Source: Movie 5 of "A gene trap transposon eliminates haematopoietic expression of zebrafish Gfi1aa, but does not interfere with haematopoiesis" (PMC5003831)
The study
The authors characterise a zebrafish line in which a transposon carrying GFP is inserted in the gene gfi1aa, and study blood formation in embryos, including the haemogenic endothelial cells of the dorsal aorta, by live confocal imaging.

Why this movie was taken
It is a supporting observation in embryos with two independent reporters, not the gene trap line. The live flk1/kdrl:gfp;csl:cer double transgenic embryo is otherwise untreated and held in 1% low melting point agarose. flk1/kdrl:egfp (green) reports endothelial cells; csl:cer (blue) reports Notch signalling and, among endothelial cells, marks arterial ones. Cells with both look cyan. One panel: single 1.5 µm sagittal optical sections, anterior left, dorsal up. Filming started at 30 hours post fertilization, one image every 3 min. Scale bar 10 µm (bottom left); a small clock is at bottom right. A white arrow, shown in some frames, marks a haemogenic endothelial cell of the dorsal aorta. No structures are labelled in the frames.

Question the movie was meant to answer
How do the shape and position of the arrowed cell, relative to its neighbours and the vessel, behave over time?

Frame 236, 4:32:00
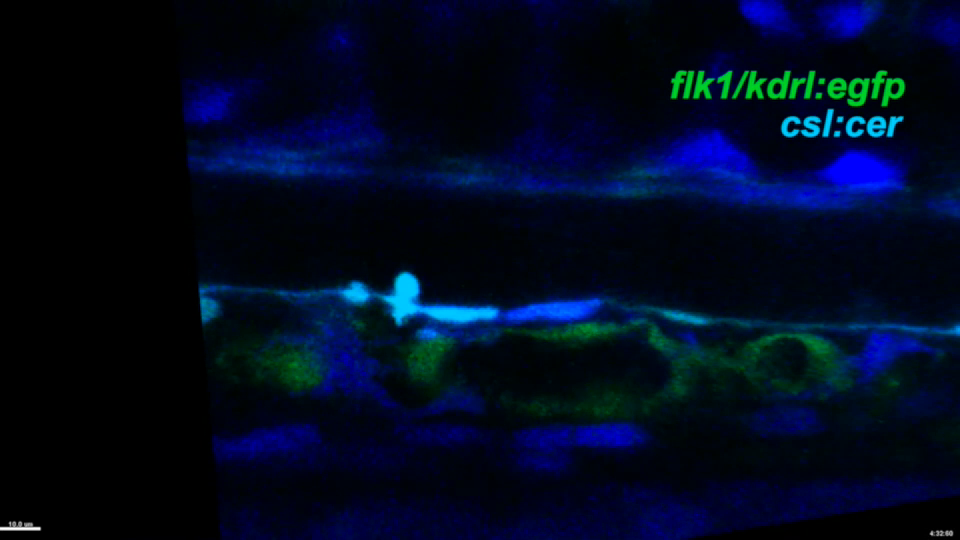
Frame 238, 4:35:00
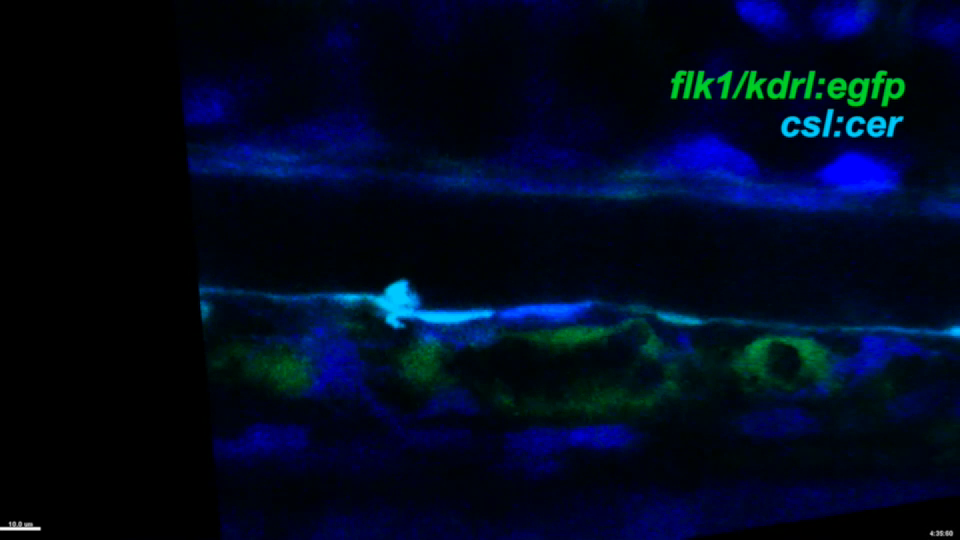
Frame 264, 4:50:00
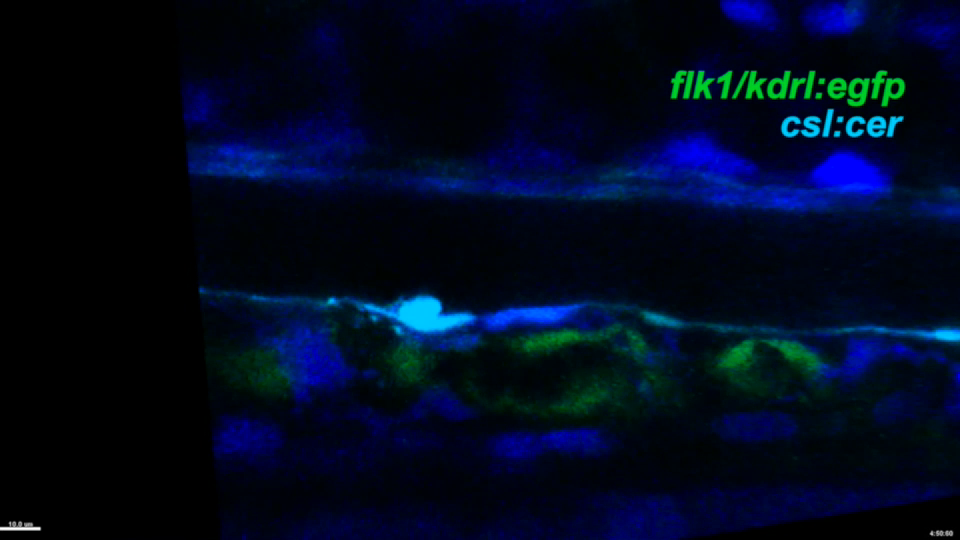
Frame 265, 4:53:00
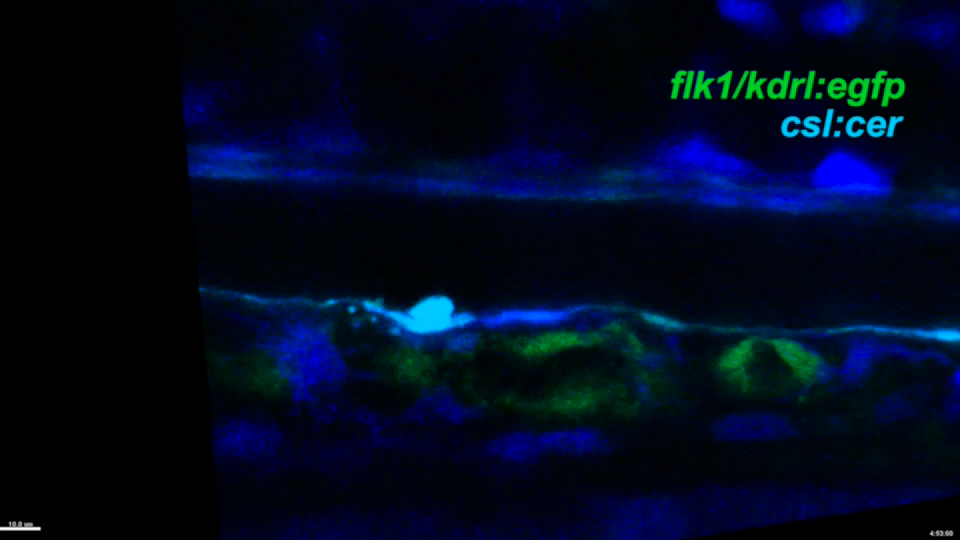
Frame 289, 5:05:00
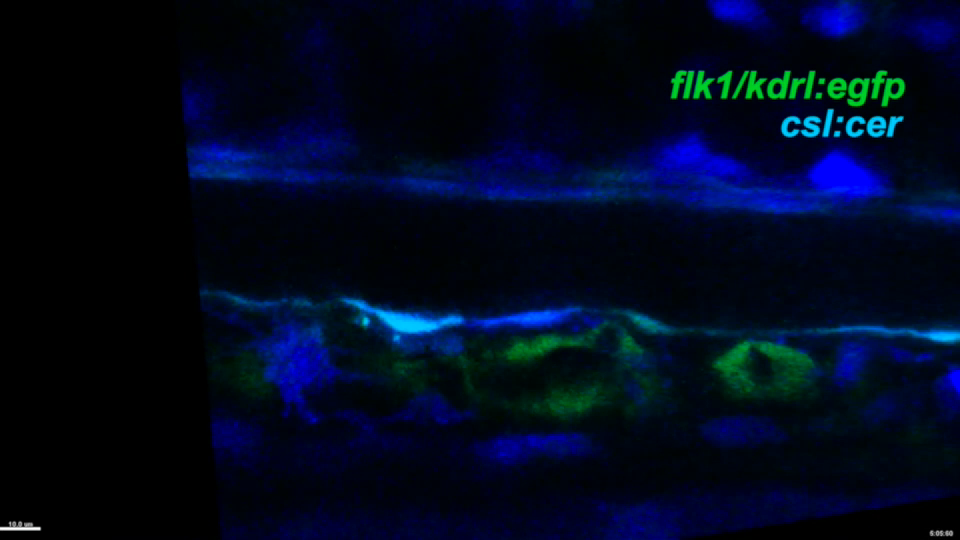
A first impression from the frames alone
A double-positive floor body rounds up and is lost into the aortic lumen, not toward the vein. Seen: after more than 90 minutes flat in the wall, the anterior wedge thickens, pushes a smooth bulge into the lumen within one 3-minute step, becomes a sphere about 9 µm wide, and is gone one time point after sitting on a narrow base. A bright double-positive cell stays in the floor. Established: zebrafish haemogenic cells usually bend and leave toward the subaortic space, whereas luminal budding is typical of mouse. Inference: this is either a luminal endothelial-to-haematopoietic release, an extruded dying cell, or a large shed bleb. Each would mean a different fate for an arterial floor cell, and the direction is unexpected in an embryo that appears to have flow.

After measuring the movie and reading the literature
Aortic floor cell rounds up, enters bloodstream
In one live zebrafish embryo, a cell-sized body in the floor of the main artery blebs, rounds into a ball about 9 µm wide on the blood side and disappears, and in that same image a smeared object of matching colour sits in the bloodstream about 110 µm further along; the source paper already reports this direct exit into the artery.

The first reader noticed a real event: one body, in one embryo. In the floor of the dorsal aorta, a bright wedge carrying both reporters stays flat until clock 4:29, then pushes a lobe into the lumen at 4:32. It passes through lobed and hollow-looking shapes, compacts into a ball about 9 µm wide from 4:47 to 4:56, and is gone at 4:59. The surrounding wall and tissue are continuous across the loss, so this is not a splice or focus jump.

The fate of the ball cannot be tested: there is no nuclear or death marker and no z-stack. Whether it left or slid sideways can be judged. At 4:59 a zigzag carrying both colours lies in the lumen about 110 µm posterior, which is downstream. A line-scanning microscope draws a moving body in this way. In 51 images tested it is the only double-positive object free in the lumen that appears for a single image, apart from the ball's own first lobe. An earlier scan of mine missed the visible ball and was discarded. That streak and ball are one body remains an inference; their colours match, but both are near the display ceiling.

Movie 3A, a second embryo with other reporters and clear flow, shows the same form: a floor body becomes lobed, frees one ball into the lumen, and leaves a double-positive body in the wall. That makes two luminal exits in two embryos. I saw none in the 16 frames surveyed from each of Movies 2 and 4.

Evidence against a clean living exit: puncta carrying both reporters come off on the tissue side from 4:35 and linger to about 5:20, the body looks hollow at 4:44, and a small anterior profile disappears. The ball's return to a compact, bright shape favours an intact cell. I put viable release near 0.65 and dying extrusion near 0.25; release into the lumen of either kind is far more certain.

The finding is not new. The movie's own caption says the arrowed cell leaves apically to enter the dorsal aorta, and the text reports apical exit up to 40 hpf, with Fig. 1Q as a still. PMC6105311 later described luminal emergence and a bursting cell in embryos without heartbeat at 48 hpf; two younger embryos here do it with flow, as the source paper already shows. What it leaves unsaid, in the passages read, is the streak, the puncta and the body that stays. A one-out, one-stays pattern holds in two of two cases, but division is untested and chance neighbours would do. Low interest: confirmed, and already reported.

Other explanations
1. Dying cell extruded into the lumen, about 0.25. For: lobing, hollow stage at 4:44, persistent puncta, vanished anterior profile. Against: re-compacts into a bright smooth ball for about 9-12 min and is lost whole; Movie 3A's ball is also bright and rounded. Not testable without a death marker.
2. Large shed bleb or cell fragment, about 0.07. For: a double-positive profile stays behind in both luminal events. Against: about 9 µm wide, and two profiles separated by a notch existed before the event. Not testable without a nuclear marker; division just before release is also open.
3. Sideways move out of the 1.5 µm section while still attached, about 0.02. For: single plane. Against: unique moving double-positive object downstream in the same image.
4. Splice, drift or display artefact, under 0.01. Wall, roof and neighbours are continuous from 4:56 to 4:59.

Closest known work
Nearest: PMC5003831 (source, opened): same event, same movie, same direction and reading. Left as new: only descriptive details (the streak, the puncta, the body that stays).
PMC6105311 (Lancino 2018, opened, passages): emergence towards the aortic lumen, and a cell bursting into pieces, in embryos without heartbeat at 48 hpf; calls the luminal direction unexpected. Same direction; differs in flow and age.
PMC11136496 (eLife 2024, opened, passages): two emergence types differing in polarity, with divisions during emergence; passages read do not show luminal release in normal embryos.
PMC8539454 (review, opened, passages): restates reversal into the lumen in some no-flow cases.
PMC13020419 (opened, passages): sclerotome cells enter the aortic lumen directly; different cell origin.
PMC8085226 and PMC4998007 seen only in search results, not opened.

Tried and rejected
First lumen scan (straight-line floor fit) missed the visible ball at two images and flagged wall profiles; replaced. Reporter ratio of freed against retained bodies in Movie 3: G/R 0.65-0.67 against 0.62-0.68, red 70-92% saturated, so it cannot tell sister cells from neighbours. Area budget of wedge against flat profile in Movie 5: masks merge and display is clipped, so it cannot decide whole-cell exit against partial shedding. Further searches on luminal exit, flow, division and endothelial death gave no closer case.

